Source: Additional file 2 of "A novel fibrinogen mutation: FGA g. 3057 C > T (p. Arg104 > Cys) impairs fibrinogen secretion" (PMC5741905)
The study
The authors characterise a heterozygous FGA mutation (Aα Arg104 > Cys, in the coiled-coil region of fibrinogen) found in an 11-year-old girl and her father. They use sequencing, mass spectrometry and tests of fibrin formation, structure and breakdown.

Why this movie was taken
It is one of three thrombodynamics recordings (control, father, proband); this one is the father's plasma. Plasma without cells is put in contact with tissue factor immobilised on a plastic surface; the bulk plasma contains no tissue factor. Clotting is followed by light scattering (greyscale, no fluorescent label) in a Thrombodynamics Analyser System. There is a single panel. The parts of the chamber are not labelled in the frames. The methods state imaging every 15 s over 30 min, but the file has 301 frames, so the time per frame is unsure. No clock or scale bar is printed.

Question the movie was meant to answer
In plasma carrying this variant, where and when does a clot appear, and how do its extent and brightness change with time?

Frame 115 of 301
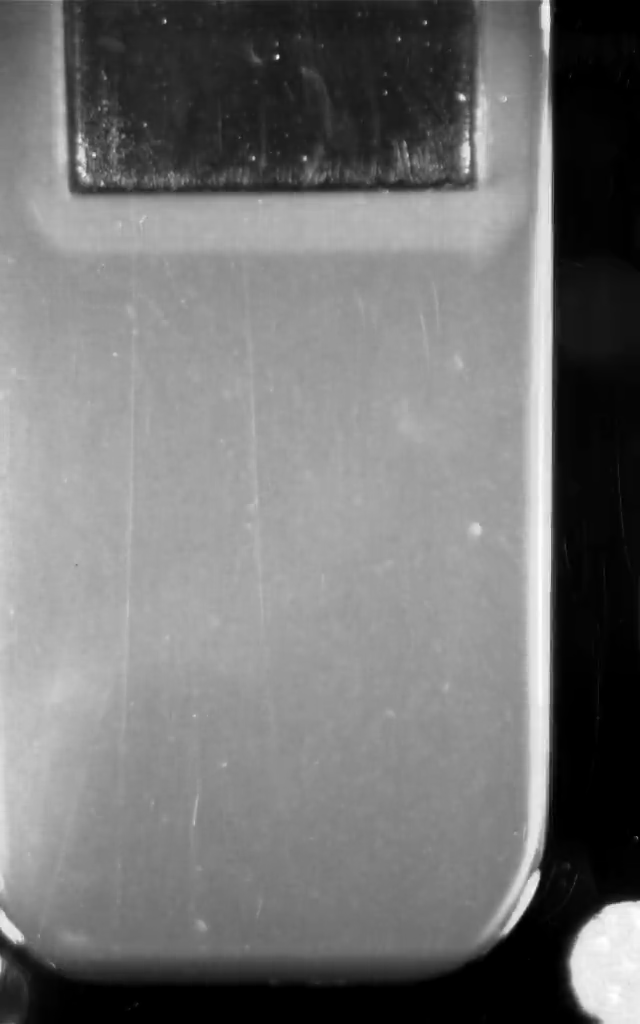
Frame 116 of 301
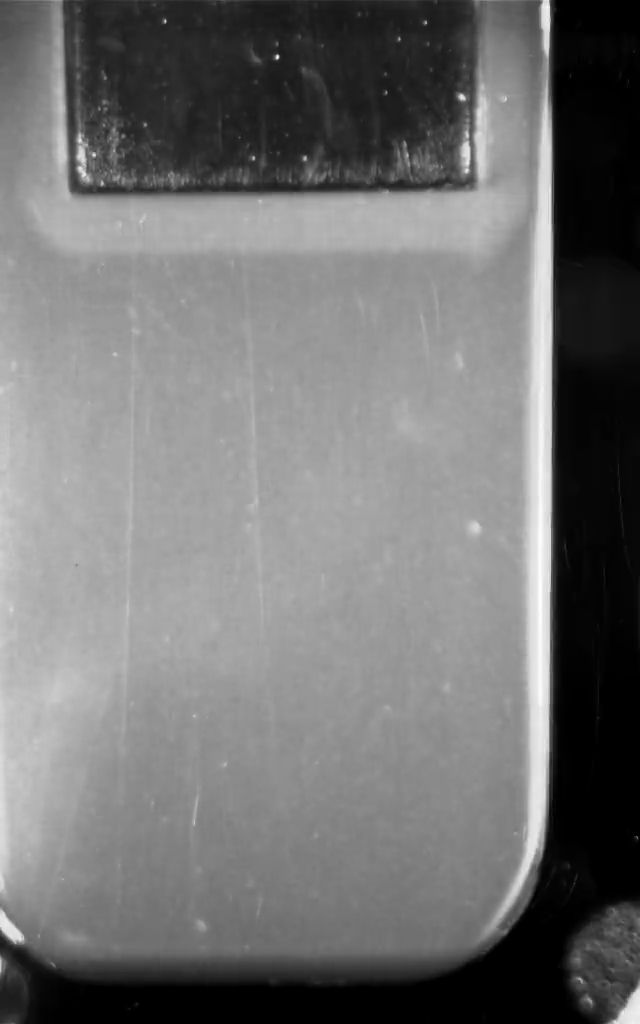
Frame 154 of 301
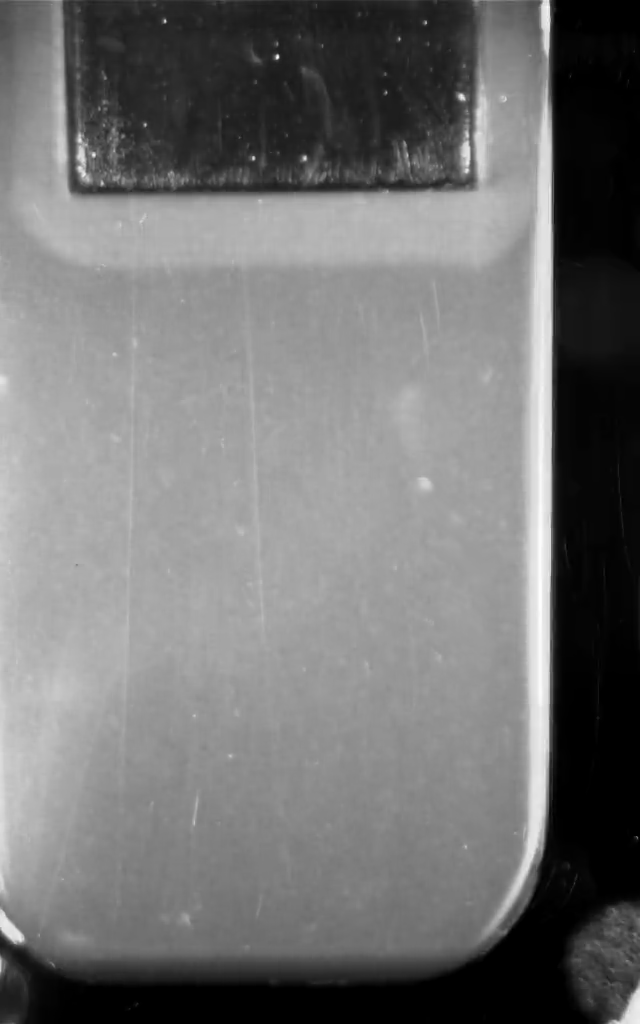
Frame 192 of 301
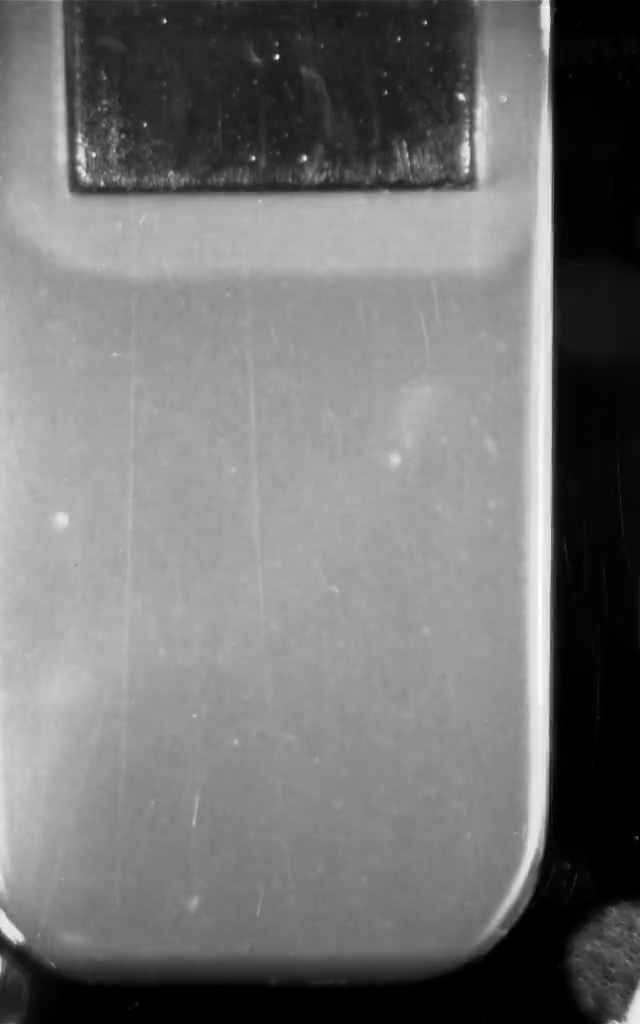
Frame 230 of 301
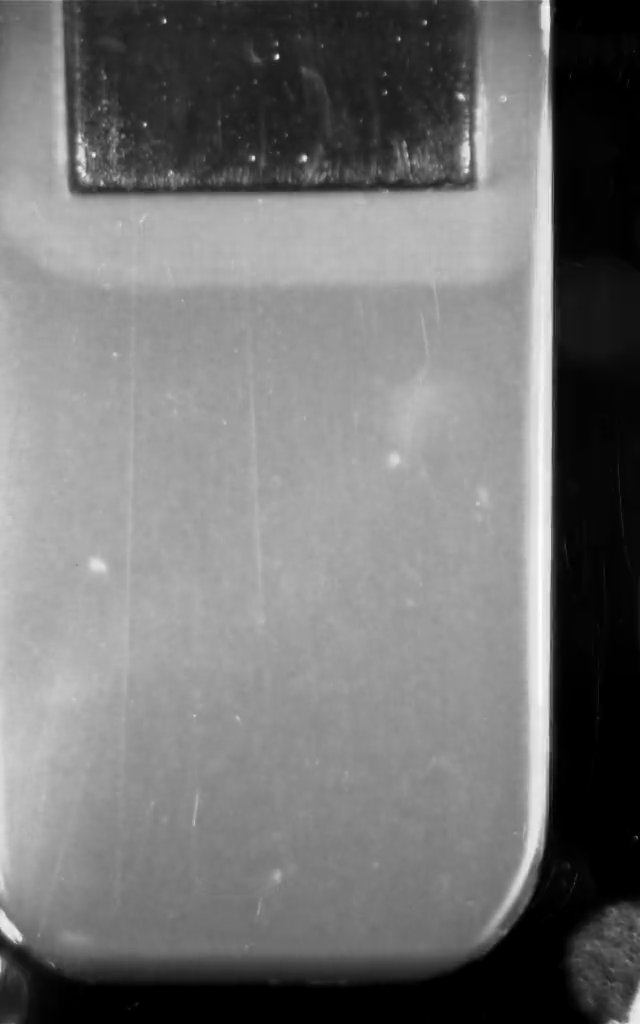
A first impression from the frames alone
A separate scattering body appears in plasma without tissue factor and enlarges to the end. Seen: a faint haze appears about frames 85 to 95, first drifts slightly, then becomes fixed and changes from an elongated wedge to a broad, rounded, brighter body, with clear plasma between it and the main front. Established: spontaneous clots can form away from the activator in this assay when plasma carries procoagulant activity. Inference: this is probably a second fibrin clot with its own thrombin source. The seed could be a microparticle, contact activation at the wall, or an aggregate of the already turbid plasma. Similar bodies were noted in the control and proband recordings, so it is not variant-specific.

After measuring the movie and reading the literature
Stray clots form away from the trigger
In 3 of 3 recordings, including the healthy control, a second clot-like body grows in plasma away from the clot-triggering surface, matching the known 'spontaneous clot' of this assay and not specific to the mutation.

None of these movies contains the tests that would settle the chemistry: no thrombin inhibitor, fibrin label or particle-cleared plasma. What follows is seen in light scatter; the cause is inferred.

Clotting should begin only on the tissue-factor insert and spread as a front. In the father's plasma a second body appears ahead of that front, near the right wall. It is real. Against a surrounding ring it brightens from zero before frame 70 to 17 grey levels at frame 301; the same mask at 45 other sites varies with an SD of 0.83. Its onset is unclear at frames 90-100 and plain by about 120. Area grows from about 480 to 7,600 pixels and integrated scatter about 30-fold. Unclotted plasma separates it from the front, and it rounds up as the first reader said.

It does not stay put because the fluid has stopped: 66 of 109 tracks in the father move after frame 200, as fast as early on, and one particle slides past the body by about 80 pixels. One bright speck reaches its edge and is held there to the end. That suggests a gel. Against a gel filling the chamber depth, a few features cross it in projection.

A growing body away from the front occurs in 3 of 3 recordings. The proband's drifts and then fixes, but no moving particle was tracked near it late, so slow local flow remains possible. The control has the largest, a curved streak that finally joins the main clot at the wall. Its ridge brightens with no steady order from the top, so it probably did not spread from the insert, although transport of thrombin or tissue factor by circulation is not excluded. With the largest body in the only control, the variant is not needed.

The paper's thrombodynamics text and table concern the activator clot only, and all five figures show other experiments. The phenomenon is known: PMC3909194 described isolated spontaneous clots in this assay, including 1 of 35 healthy donors, and PMC7259734 measured particle-seeded ones. Growth here is 0.43-0.71 of front speed depending on threshold, which overlaps published values but does not identify the seed. The gentle 2000 g spins and no mention of a contact inhibitor offer ordinary causes.

A by-product to check: the main fronts coincide within 1-2 pixels in 3 of 3 movies, although Table 4 gives a larger control clot. Scale or time base may differ between files.

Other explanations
1. Focus change or passive aggregate: about 5%. Integrated scatter rises about 30-fold in the father, which a focus change would not give. Capture of passing material adds something (one speck seen).
2. Illumination, encoding or display artefact: <2%. 45 matched sites give SD 0.83 against 16.8.
3. Thrombin or tissue factor carried from the insert by circulation: about 20%, not excluded. For: circulation; the control streak is curved like a flow line and merges with the main clot at the wall. Against: clear gaps in father and proband; the control ridge passes threshold 4 within frames 176-211 from y=440 to 740, with no steady order from the top.
4. Contact activation at plastic as sole seed: about 20%. For: no contact inhibitor is mentioned. Against: the proband's body drifts while growing, so that one did not start fixed to a wall.
5. Variant-specific aggregation: <5%. The largest body is in the 1 control.

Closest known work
Nearest: PMC3909194 (opened by passages). Same assay; isolated activator-independent spontaneous clots in patient plasma and in 1 of 35 healthy donors, attributed to factors IXa/XIa with contact-activating microparticles and removed by high-speed centrifugation. Same: growing scattering bodies away from the activator. Differs: disease cohorts, inhibitors tested.
PMC7259734 (opened by passages): seeded centres with measured growth; low-dose clots are often under half the activator clot's scatter; particles added, with corn trypsin inhibitor present.
PMC5501595, PMC7764115, PMC10164663: seen only as search openings, not opened.
Left as new: occurrence in one family with a fibrinogen variant plus its control, and the drift, fixing and particle capture, which I did not find in the passages read.

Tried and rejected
Windowed cross-correlation flow: dominated by fixed scratches and noise, not used. First linking script gave plots for two movies but no table; repeated with counts for all three. In the control, links near the streak may be streak texture, so they are not used as flow. One hand track jumped between specks and was dropped. The control-front test failed on the dark line at the insert edge, so whether the streak inflated the tabulated control size is untested. Father area values before about frame 105 belong to another speck. The two-point growth ratios 0.48 and 0.43 from my first draft are replaced by fitted ranges.

